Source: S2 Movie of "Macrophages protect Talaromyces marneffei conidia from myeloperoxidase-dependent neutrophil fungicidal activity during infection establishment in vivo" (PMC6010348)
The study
The authors infect living, transparent zebrafish embryos with conidia (spores) of the fungal pathogen T. marneffei and examine what neutrophils and macrophages each do while infection is being established.

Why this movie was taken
It is part of the live imaging of first encounters between leukocytes and conidia after local injection into a somite (trunk muscle block) of an embryo about 52 h post fertilisation, at 28°C. Conidia are pre-stained with calcofluor (blue). Neutrophils express EGFP (green, mpx promoter) and macrophages express mCherry (red, mpeg1 promoter). The movie caption names only Tg(mpx:EGFP), but the related figure legend gives Tg(mpeg1:mCherry/mpx:EGFP), and red cells are visible. Single panel, confocal z-stack shown as a projection, so overlap in the image need not mean the same depth. The printed clock runs from 0 to 26 min over 35 frames (about 46 s apart, calculated). Scale bar 10 µm.

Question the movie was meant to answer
How do leukocytes near the injected conidia move and behave towards them, and does this differ between green and red cells?

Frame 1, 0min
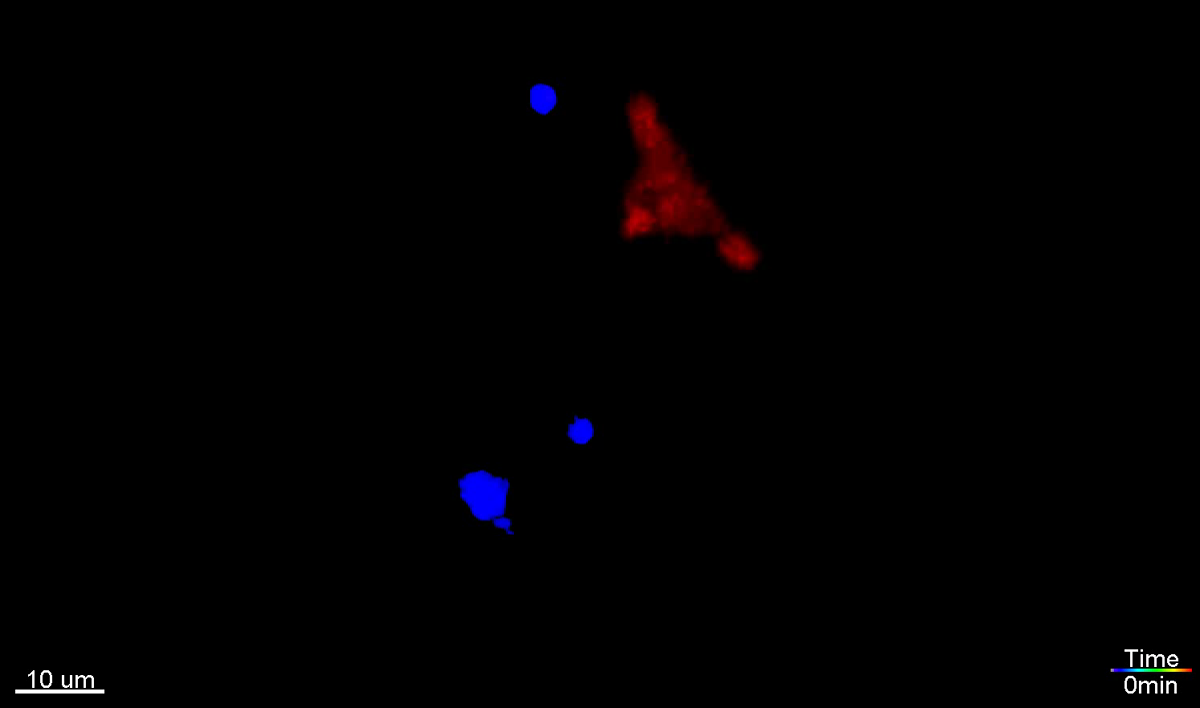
Fungal spores have been placed in the trunk muscle of an embryo that must rely on innate immunity, since adaptive immunity is not yet functional at this age. Calcofluor binds chitin and other β-linked polysaccharides in the conidial wall, so it marks the fungus itself. mpeg1-driven mCherry fills macrophages and mpx-driven EGFP fills neutrophils. In other infections, both cell types follow cues from damaged tissue and microbes, such as chemokines and complement fragments, crawl by actin-driven protrusion, and engulf particles after receptors recognise wall sugars such as β-glucan. The movie asks which cell reaches the conidia, and by what kind of movement.

At the start, the conidia are still unclaimed by any labelled cell: two lie singly, each about 3 µm across, and a larger irregular body of about 5 µm is probably a small clump. One macrophage, roughly 20 µm long, lies within 10 µm of the nearest spore but shows no contact and no calcofluor inside it. Its three blunt arms suggest it is probing the spaces between muscle fibres, without a clear single leading edge; one frame cannot show whether it has sensed the spores. No neutrophil is visible, so any that takes part must migrate in.

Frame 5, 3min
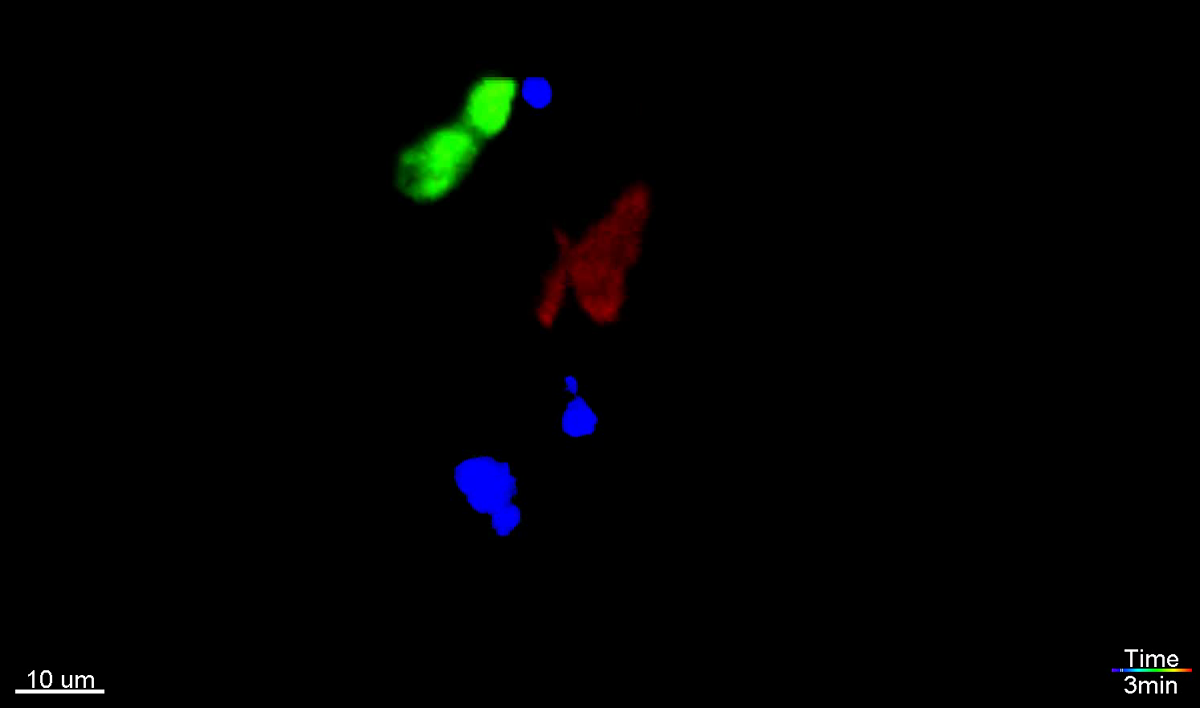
The macrophage has committed to a direction: it is crawling toward the lower conidia and leaving the nearer upper spore behind. It first extends an arm that way, then its body follows and the opposite arms shorten. The cell moves about 12 µm in 3 min, and two forward protrusions now end roughly 6-7 µm from the next fungal material. Actin-driven protrusion with rear contraction probably powers this. The path suits chemotaxis, but could also be patrol along gaps between fibres.

A neutrophil has arrived much more abruptly, probably from outside the imaged volume: a faint mixed signal becomes strong EGFP within one interval. It briefly overlaps the upper conidium in projection, then elongates away from it into two lobes joined by a narrow waist, probably one cell squeezing through a tight space, though two cells are possible. The spore stays put and outside the EGFP, so this looks like contact or a near pass without uptake.

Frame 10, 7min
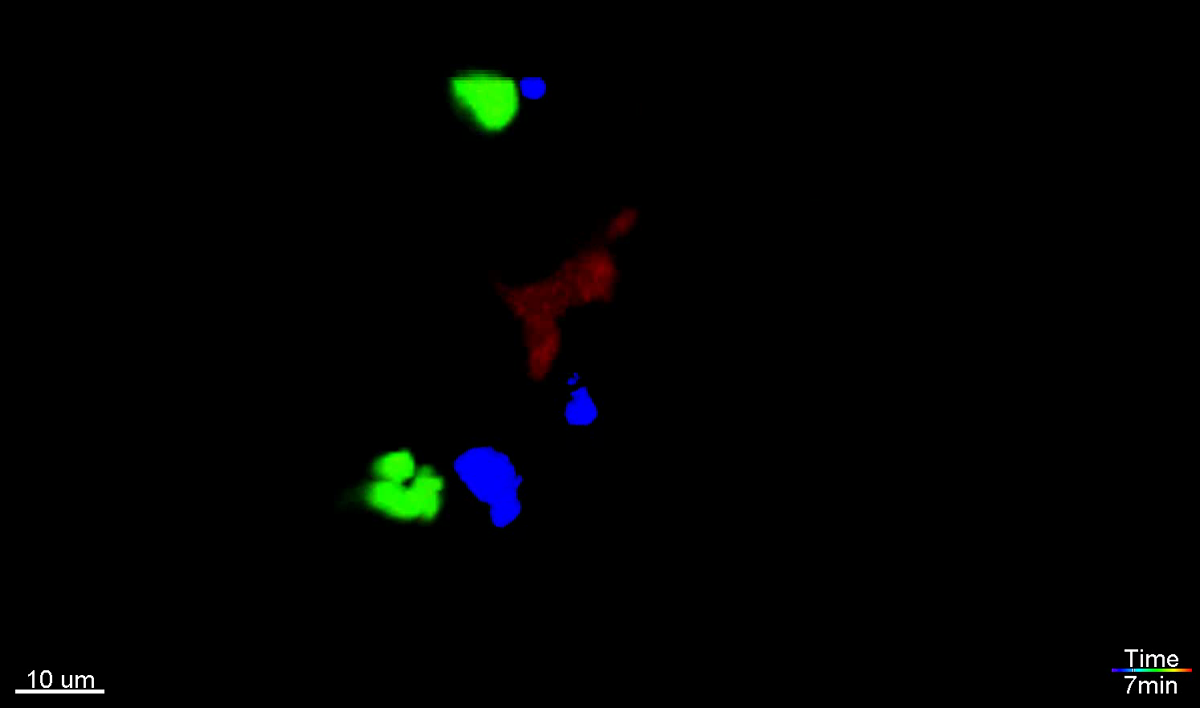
The neutrophils are now closing on both ends of the fungal deposit, while the macrophage probes from nearly the same spot. A second neutrophil reaches the lower conidial clump: patchy EGFP at 6 min becomes a bright, lobed cell within one interval, its edge under 2 µm from the fungus. That jump means it entered the imaged volume, not that it switched on mpx. The gaps between its lobes contain no calcofluor, so they are probably folds or protrusions, not ingested spores.

Neutrophil EGFP beside the upper spore withdraws to the volume's edge, stretches out again, then rounds up against the spore, still without visible uptake. This could be one cell lingering or several taking turns.

The macrophage sends an arm past one side of the single lower conidium, retracts it, then extends another on the opposite side, ending about 3 µm short. "Committed to a direction" was therefore too strong; competing protrusions, perhaps steered by weak cues or muscle fibres, fit better.

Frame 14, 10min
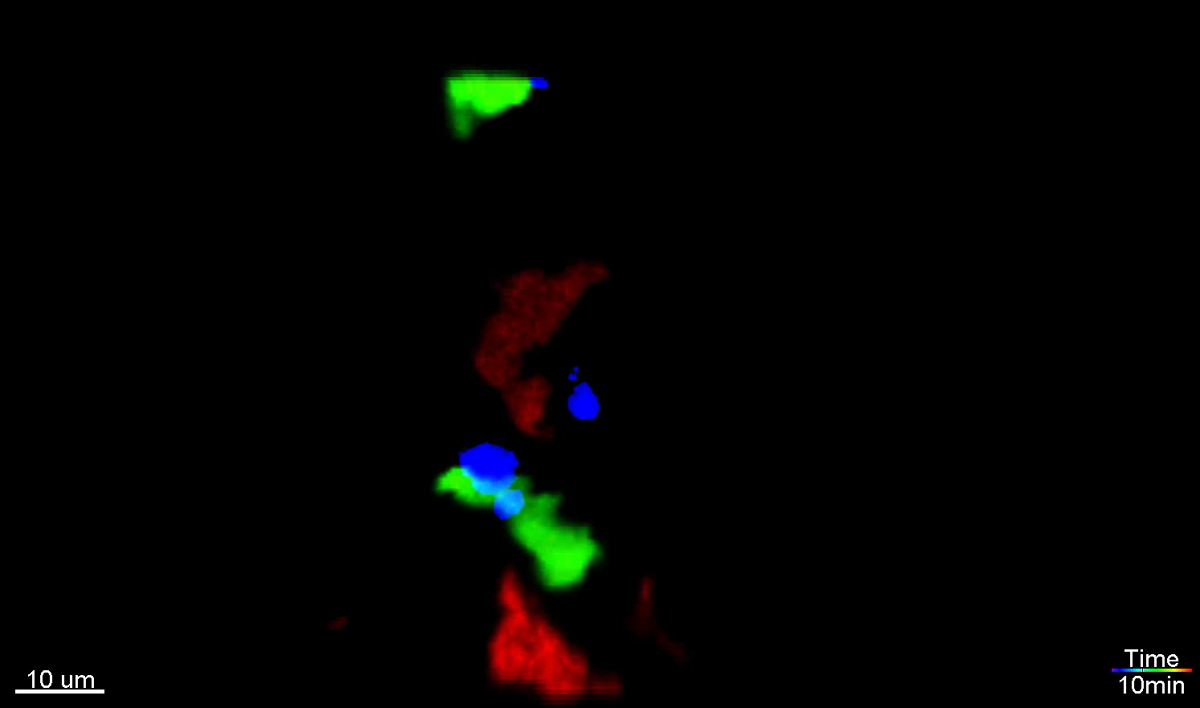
The lower neutrophil has moved from approach to contact, and is now crawling across the conidial clump rather than visibly removing it. One lobe first overlaps the clump's near side, then EGFP spreads along its lower half and emerges beyond it. By 10 min most of the cell body lies past the clump, with a rear portion still trailing. The leading edge advances roughly 19 µm in about 3 min, probably by actin-driven protrusion with the rear pulled along. The clump hardly moves, so the mixed EGFP-calcofluor signal fits wrapping or passing above or below it and does not establish phagocytosis.

The original macrophage still probes, ending an arm 2-3 µm from both the clump and the single conidium. A second, brighter macrophage enters below and points an arm toward the clump, suggesting recruitment, though patrol is possible. Another mCherry-positive cell appears only briefly. The upper neutrophil repeatedly touches its spore and pulls back; the spore's shrinking outline at the volume edge probably reflects drift, not digestion.

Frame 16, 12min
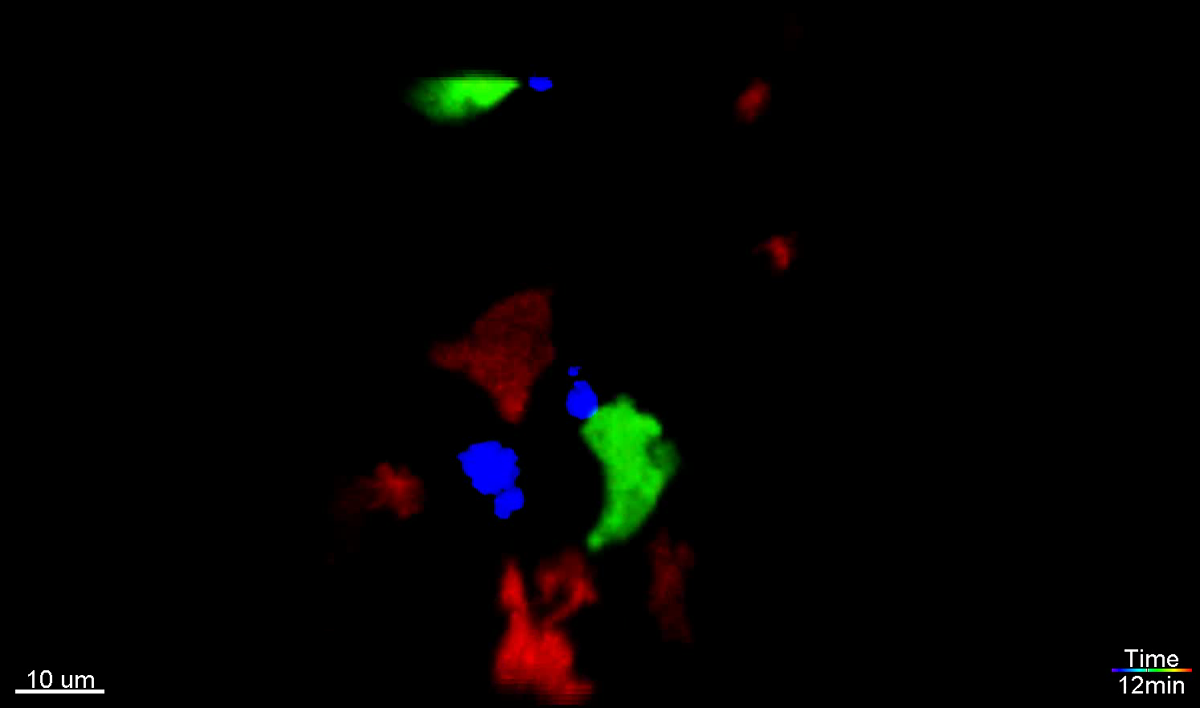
The lower neutrophil lets go of the clump and carries nothing visible away, so the earlier mixed EGFP-calcofluor signal was contact or overlap in depth, not uptake. It first bends into a U, with its rear still on the clump while the front turns back toward the single conidium. The rear then detaches, and within one interval the front touches that spore's lower edge, leaving a tapered tail behind. The front covers about 20 µm in roughly 1.5 min, faster than before. Turning from one fungal target to another suggests a local cue, though chance re-steering is possible. The clump keeps both its parts.

The macrophages behave differently. The original one pushes an arm to within 1-2 µm of both fungal targets, then widens and pulls it back without touching either, and the bright one below splits its front into two arms, still about 5 µm short of the clump. More mCherry-positive cells or processes appear, one on the clump's far side and also about 5 µm from it, consistent with recruitment. The upper neutrophil shrinks back, then re-extends just short of its spore.

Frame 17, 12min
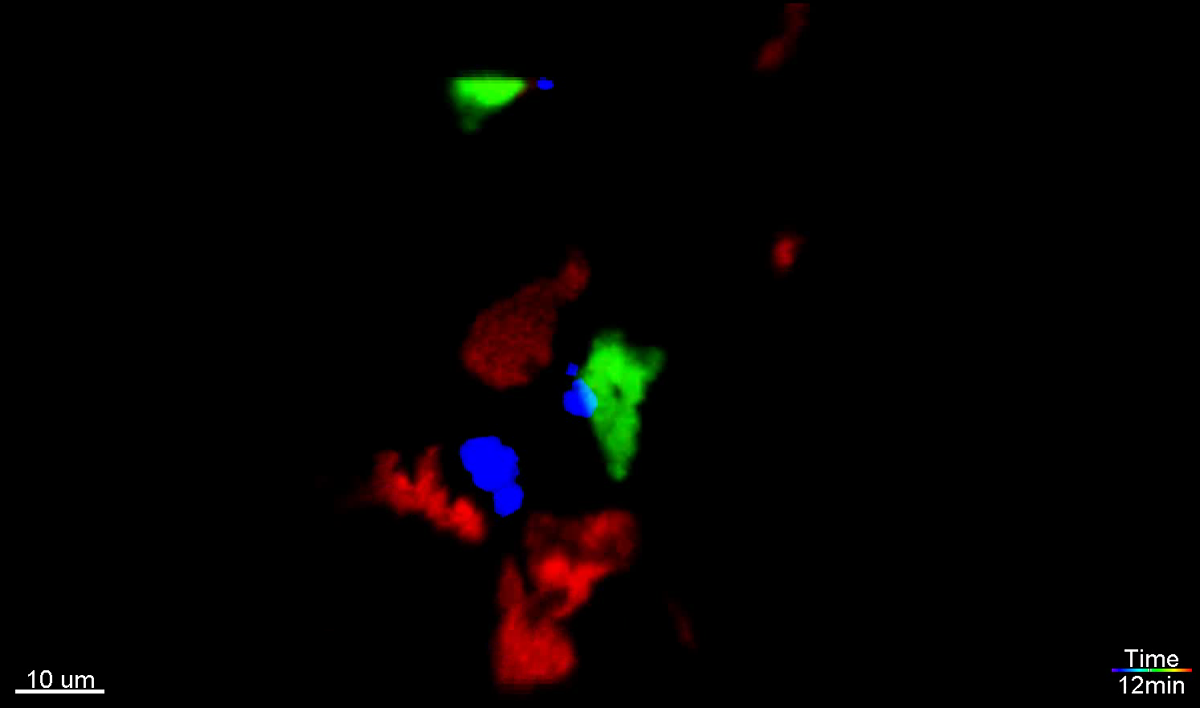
The lower neutrophil keeps hold of its new target and pulls the rest of its body up alongside the single conidium. EGFP now overlaps roughly the right half of the spore, where before it touched only an edge, while the front advances about 7 µm and the tail shortens behind it. The spore barely shifts and is not enclosed, so this could be early engulfment, membrane spreading over the wall, or a pass at another depth.

The macrophages do not act together. The original one retracts the arm nearest the clump, rounds up and extends a narrow process away, which again suggests probing rather than steady attraction. Two others converge: the one at the left pushes a ruffled front about 7 µm closer, and the lower one broadens an arm, though a second overlapping cell could contribute. Both end roughly 2 µm from the clump, which strengthens the case for recruitment, probably by local cues, but neither shows contact.

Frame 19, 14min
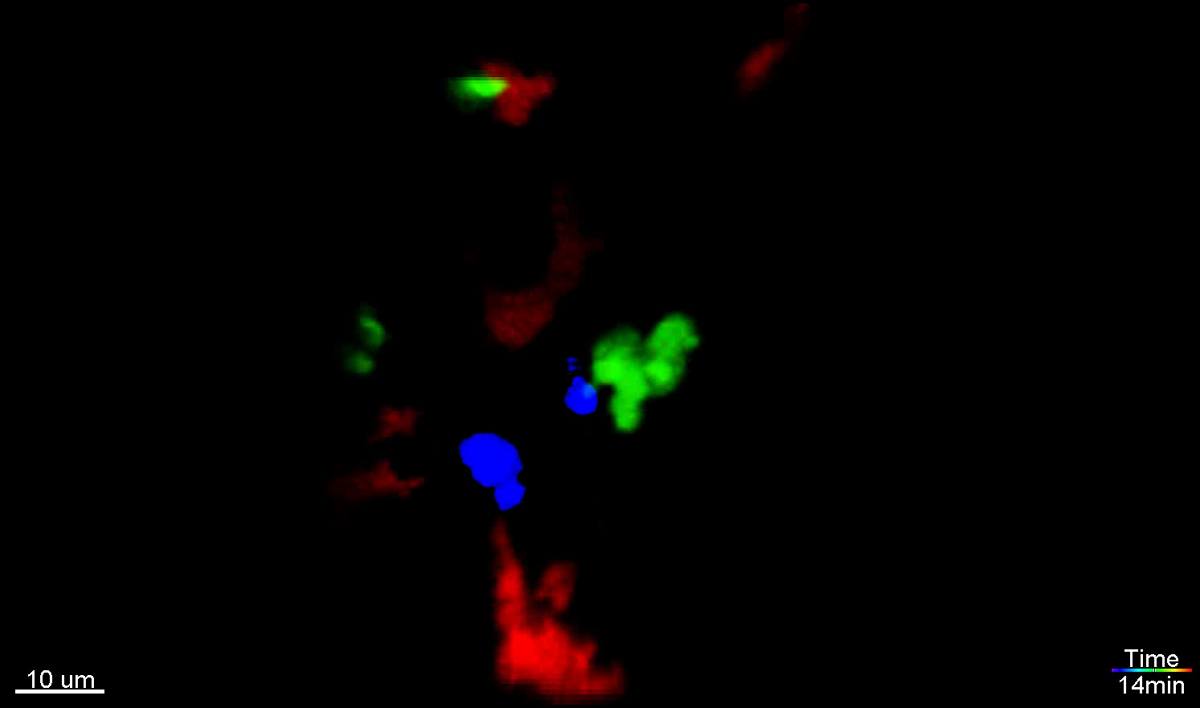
The lower neutrophil is now backing off the single conidium and leaving it in place, which weakens the early-engulfment reading. Its EGFP overlap shrinks from nearly half the spore to a small corner, while one lobe extends away. As at the clump, contact ends without visible uptake.

The macrophages keep swapping protrusions. The lower one withdraws its broad arm and drives a narrow one about 5 µm forward, ending 1-2 µm from the clump's lower part. The left one pulls back to about 5 µm and fades into two pieces, probably leaving the imaged depth; the original macrophage also dims.

At the upper spore, a macrophage process wedges in between the neutrophil and the spore. At 13 min it abuts the spore, which shifts about 1 µm away from the neutrophil while the other fungal deposits barely move sideways. One interval later mCherry covers the spore's position and the calcofluor is gone. Digestion could hardly erase the stain this fast. The spore was already at the volume's edge, so drift may have helped, but a sideways shift at the moment of contact suggests that the macrophage pushed it out of view, or took it up and carried it away. Faint EGFP patches to the left suggest another neutrophil arriving.

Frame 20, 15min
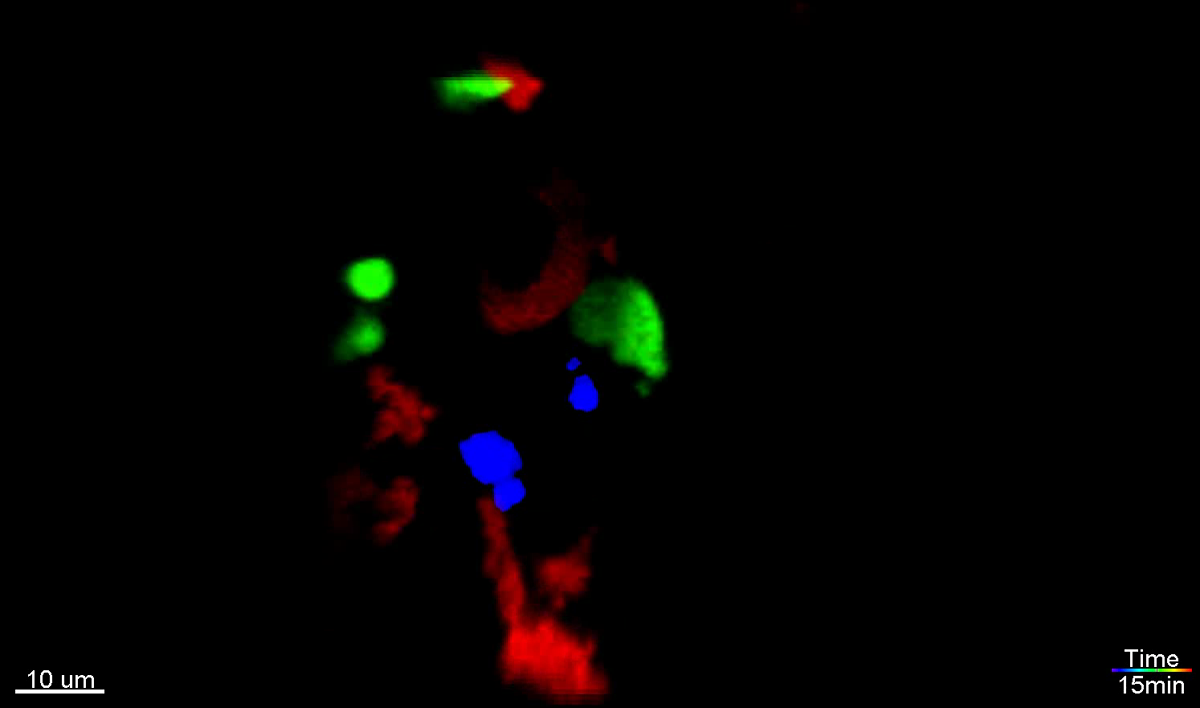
The lower neutrophil has now fully released the single conidium, which stays where it was with no EGFP left over it. This further weakens the early-engulfment reading: the neutrophil sampled both fungal targets and took neither. It pulls in its lobes, becomes a compact body and shifts about 5 µm toward the original macrophage, meeting it in projection. Half of it dims, so part of the cell has probably moved out of the imaged depth. That macrophage curves into a crescent, still dim and off the spores.

The lower macrophage keeps extending the same narrow arm, adding 2-3 µm so that its tip now reaches the edge of the clump's smaller part in projection. Sustained growth in one direction suggests attraction more than the earlier alternating probes did, but no mCherry surrounds the fungus.

The left macrophage pieces broaden again, the upper one ending about 4 µm from the clump, so the earlier fading was not a lasting departure. Above them the faint EGFP becomes two bright rounded bodies, confirming neutrophil arrival as one lobed cell or two. At the top, neutrophil and macrophage remain overlapped without calcofluor.

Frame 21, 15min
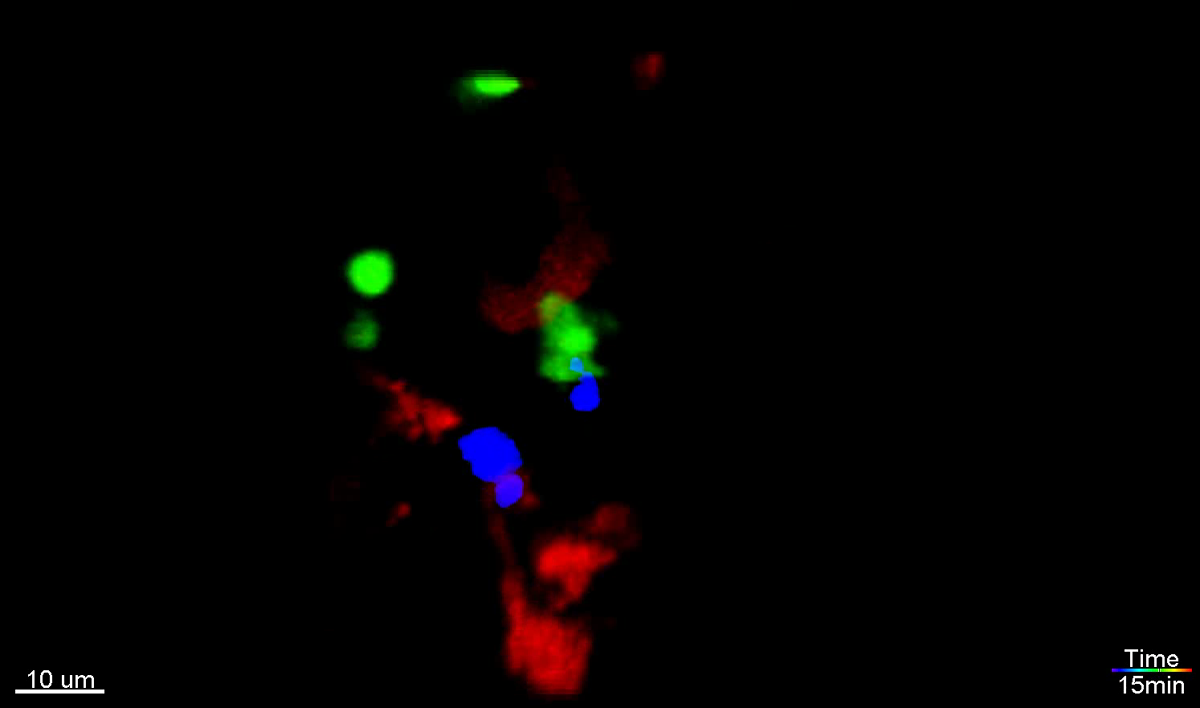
The lower macrophage has made its first apparent contact with the fungus. Its narrow arm, growing steadily over recent frames, now reaches the clump's smaller part: mCherry overlaps that conidium's calcofluor and shows on both sides of it. This could be an early phagocytic cup, with actin pushing membrane around the spore after wall receptors bind. However, the conidium has not moved, and the arm could lie above or below it, so uptake is not established. The left macrophage also sharpens its front and advances about 3 µm, ending 1-2 µm from the clump's larger part.

The lower neutrophil has not abandoned the single conidium, as the last note implied. It swings back within one interval and covers the small calcofluor fragment beside the spore, leaving the main body free, so this is renewed sampling.

At the top, the macrophage process withdraws from the neutrophil and no calcofluor reappears, so masking by that process does not explain the missing spore.

